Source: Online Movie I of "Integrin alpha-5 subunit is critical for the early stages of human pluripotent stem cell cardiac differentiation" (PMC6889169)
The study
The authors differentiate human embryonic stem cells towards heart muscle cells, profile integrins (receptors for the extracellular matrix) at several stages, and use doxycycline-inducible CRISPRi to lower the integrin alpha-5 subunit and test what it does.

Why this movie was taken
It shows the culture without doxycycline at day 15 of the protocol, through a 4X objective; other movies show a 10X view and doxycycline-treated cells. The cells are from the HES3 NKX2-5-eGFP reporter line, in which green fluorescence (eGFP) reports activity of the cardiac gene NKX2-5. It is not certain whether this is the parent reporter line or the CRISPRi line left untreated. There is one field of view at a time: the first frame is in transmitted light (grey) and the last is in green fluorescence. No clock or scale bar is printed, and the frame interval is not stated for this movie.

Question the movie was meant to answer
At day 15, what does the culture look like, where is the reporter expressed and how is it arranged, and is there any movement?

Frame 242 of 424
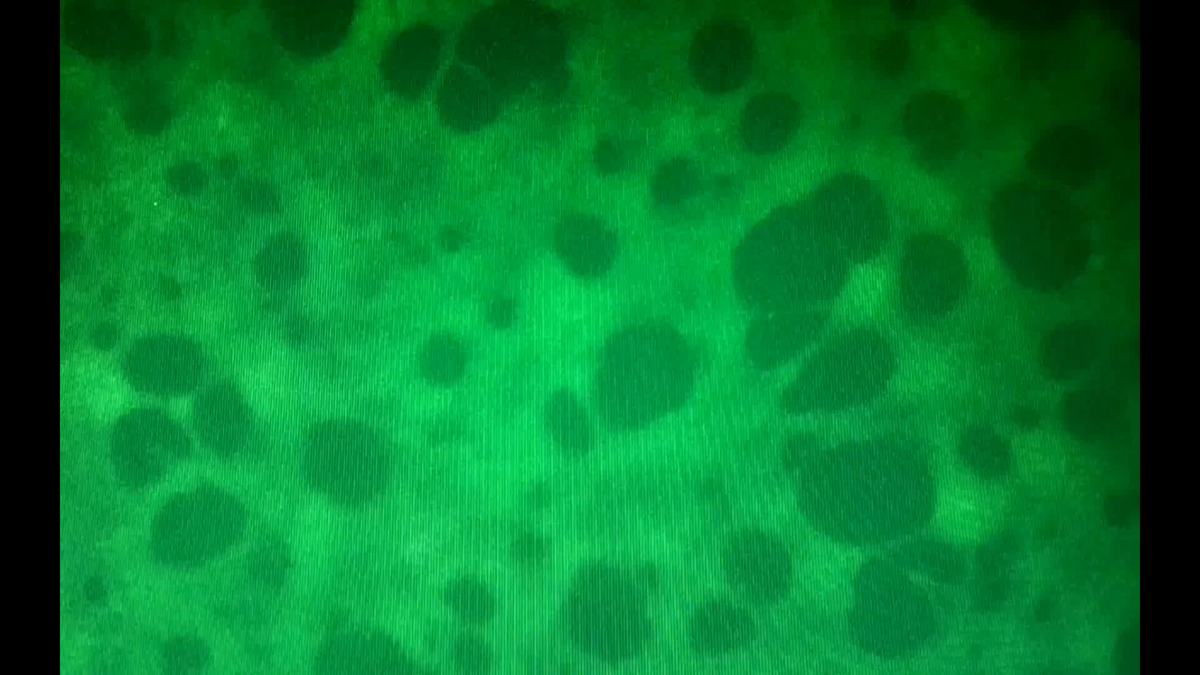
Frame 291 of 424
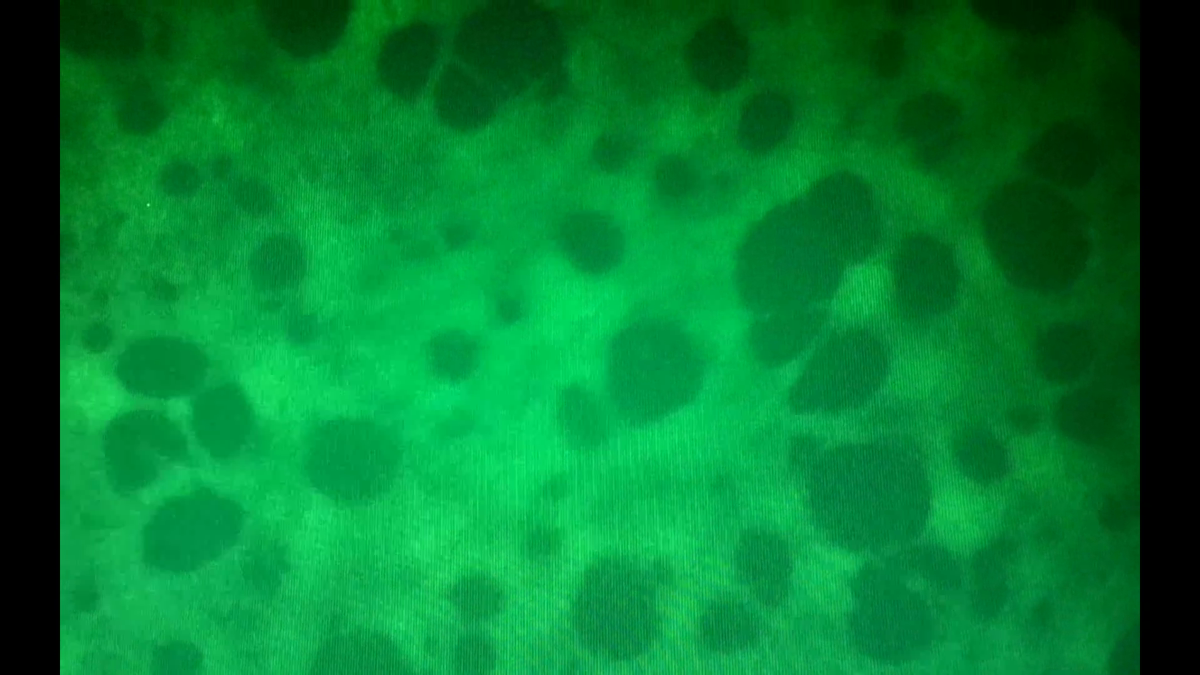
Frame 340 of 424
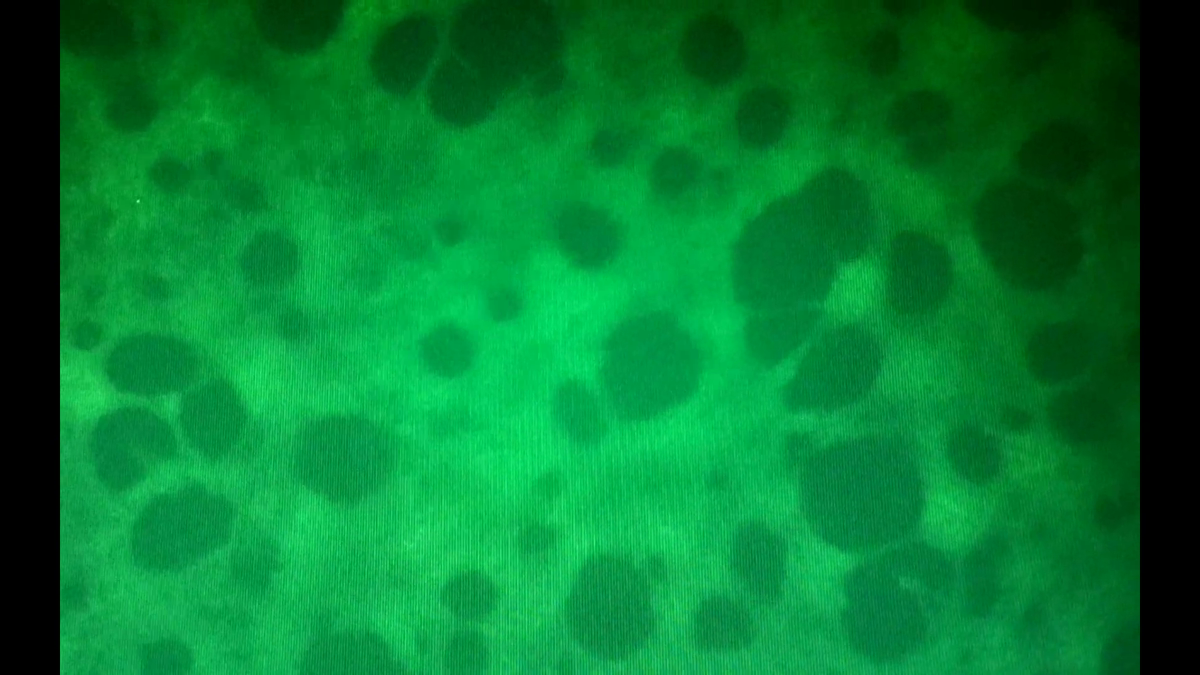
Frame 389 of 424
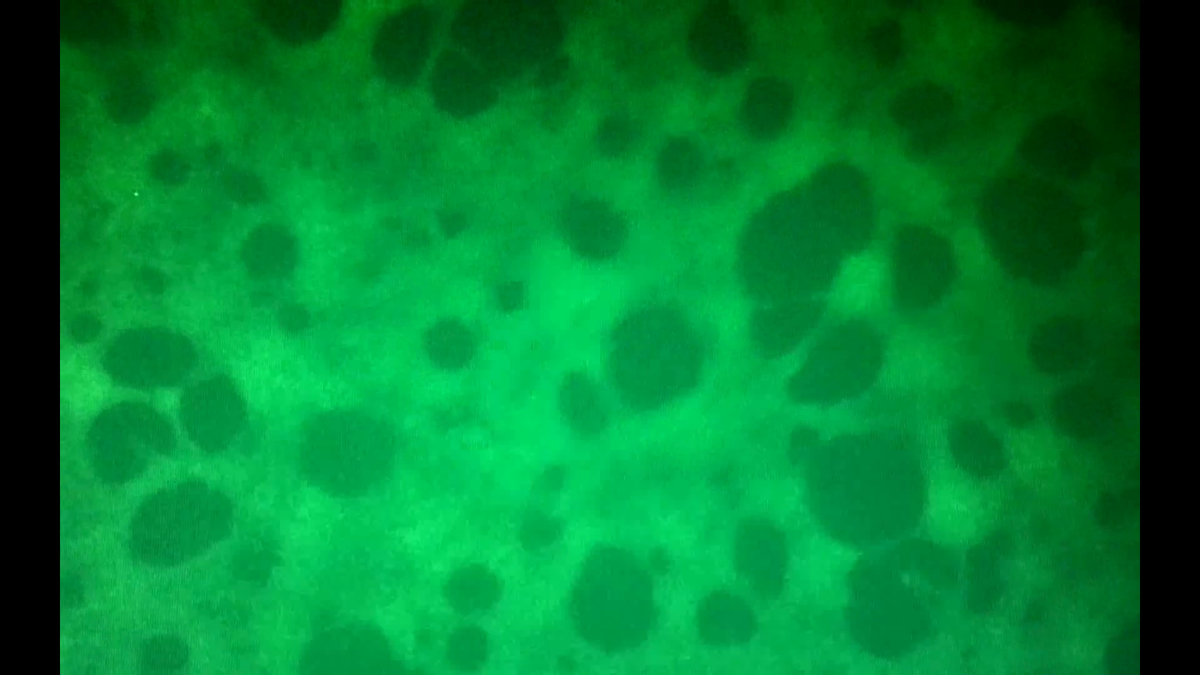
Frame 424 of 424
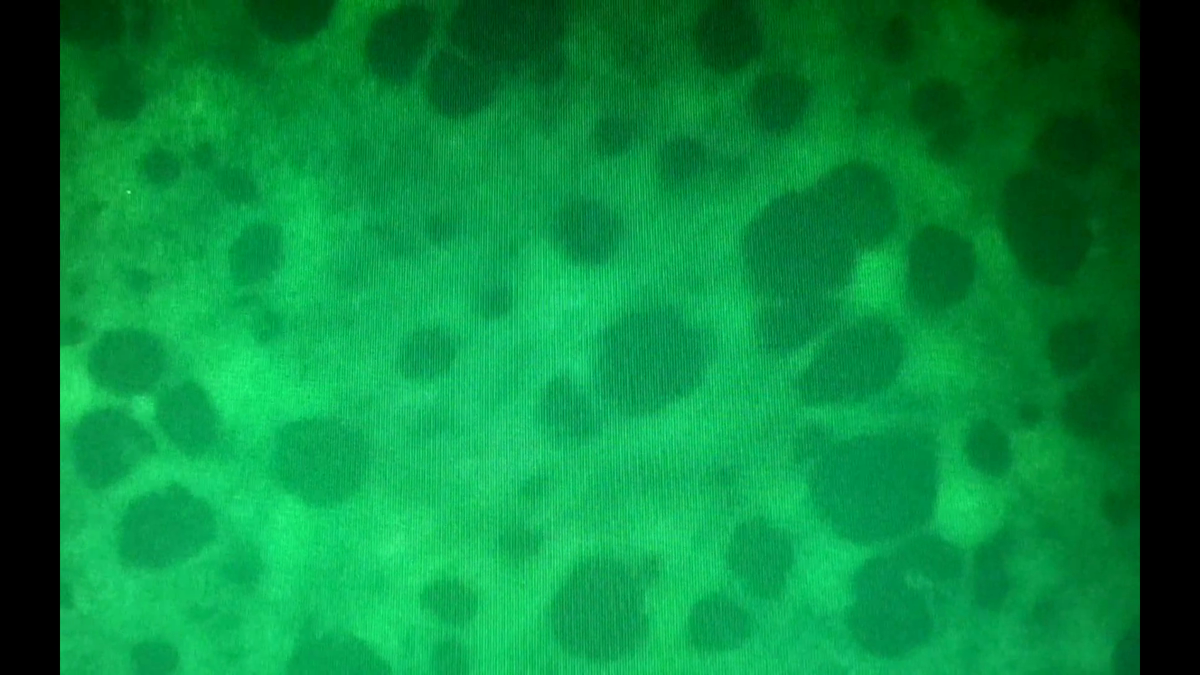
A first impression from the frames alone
Smooth, rounded NKX2-5-poor islands of many sizes stud an otherwise continuous cardiac network. Frames: dozens of sharply bounded round or oval islands, from very small to large and lobed, lie in the reporter network, with the largest grouped on one side. Inference: non-cardiac cells may have sorted out or grown as colonies, or openings may have been rounded by tension in the sheet. Knowledge: both differential adhesion and contractile margins make smooth rounded boundaries. The background does not explain the pattern.

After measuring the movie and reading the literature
Round NKX2-5-poor patches in a beating heart-cell sheet
At day 15 the glowing, beating heart-cell sheet is pierced by about 43 rounded dark patches in this one view; they are real and already pictured in the paper, but this movie cannot show whether they hold other cells or are openings.

Two tests the interpretation needs could not be run: lineage markers on the island cells, and a time-lapse of how islands form. A third, matching islands to transmitted light in this same movie, was run and came out against openings: bare-looking area lies in islands for 13%, below the flipped-control 5th percentile of 15%, and no alignment beat controls. The grey and green parts may differ in field or contraction phase, so sorting, colony growth and openings all remain possible here.

The observation stands. About 43 dark, mostly round regions, 23 to 143 px across, cover a fifth of this one green field. The median image is blurred by beating, so roundness is somewhat flattered, but the round outlines are also plain in single frames. 24 of 31 followed islands persist and move with the beat, about 27 px every 23 frames, by amounts that differ between places; a bubble, dirt or camera shake would not do this. 21 of 24 change apparent area at the beat, but not together (correlation 0.08). 'Largest on one side' was seen by eye and not tested.

The pattern recurs in 1 of 1 other untreated green movie. Both dox green movies look different, with irregular gaps or cords, as the paper says. Untreated transmitted light shows rounded pits, but no reporter to match.

At 10X, islands and transmitted light do match for small shifts: 48 to 62% of bare-looking area lies in islands, against a control maximum of 43%. The largest are part clear floor and part clumps, and published merged panels look the same. A wider 10X search did not beat its control (0.26 against 0.28). On balance I favour openings or thin places with NKX2-5-negative clumps or debris on the floor, about 65%, over solid colonies, about 28%. Tension as the rounding cause is untested.

This is not new. Fig. 5A and Fig. S1B show it, and the text names the contractile network that surrounds the islands. Cardiac sheets and cords with failure at colony centres are reported in PMC10244346, networks condensed by pre-epicardial cells in PMC8370973, and contractile hole opening in smooth muscle in PMC10008632. What remains is a count and beat tracking in one field. A link between gap roundness and alpha-5 is weak: 0.87 untreated against 0.70 dox at 4X, but 0.59 in the untreated 10X field.

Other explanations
(1) Colonies of non-cardiac cells that sorted out or grew, without openings: about 28%. For: textured floor in most islands; main-movie bare area avoids islands; 60 to 78% of cells are eGFP-positive by flow cytometry, so negative cells are present. Against: clear floor in the largest 10X islands and in some published ones. No marker test. (2) Optical or display artefact (bubble, dirt, moire): below 3%. Islands move with the beat by different amounts at different places and occur in a second untreated movie and in published stills. Moire motion was not measured. (3) Debris lying over a continuous green sheet: about 4%; clear floor at 10X argues against it. (4) Cause of the gaps, all untested: failure at former colony centres (PMC10244346), cell loss, or contractile tearing (PMC10008632). The paper's day-2 picture has pale rounded patches but day 3 looks filled, which speaks against simple persistence.

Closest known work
Nearest: PMC6889169 (source, opened): same culture and same pattern pictured; what is left is only the count, sizes and beat tracking of islands in one field. PMC10244346 (opened): cardiac PSC monolayers where cTnT-positive cells form sheets or cords and cells at centres of large starting colonies tend to fail; same kind of mosaic, but smooth round islands are not described in the passages read. PMC8370973 (opened): pre-epicardial cells condense cardiomyocytes into a connected network; added or induced partner cells and far lower cardiac coverage. PMC10008632 (opened): contractility opens holes in smooth muscle sheets; analogue only. PMC7827232 (opened): nothing relevant in the passages read.

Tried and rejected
Corrections to my first report: I had said moire is stationary; that was not measured. I had also said dox 4X brightness did not beat controls; in a check it did (zero-shift r -0.12 against a control minimum of -0.08), but its texture, bare area (0.47 against control median 0.44) and wide search did not. Other results that fit poorly: main grain correlation reached -0.085 (control minimum -0.078), and dox 10X grain was -0.14 at zero shift (control minimum -0.11), both opposite to a smooth-floor reading. 10X brightness was -0.07 at zero and -0.17 at best shift, against a control minimum of -0.06, fitting brighter islands. Dense optical flow was noisy (area strain up to 129%), rejected. Common opening or closing with each beat: not supported (area correlation 0.08 main, 0.18 at 10X). A check gave undefined values for three movies, a check stopped with an error, and a check printed nothing.

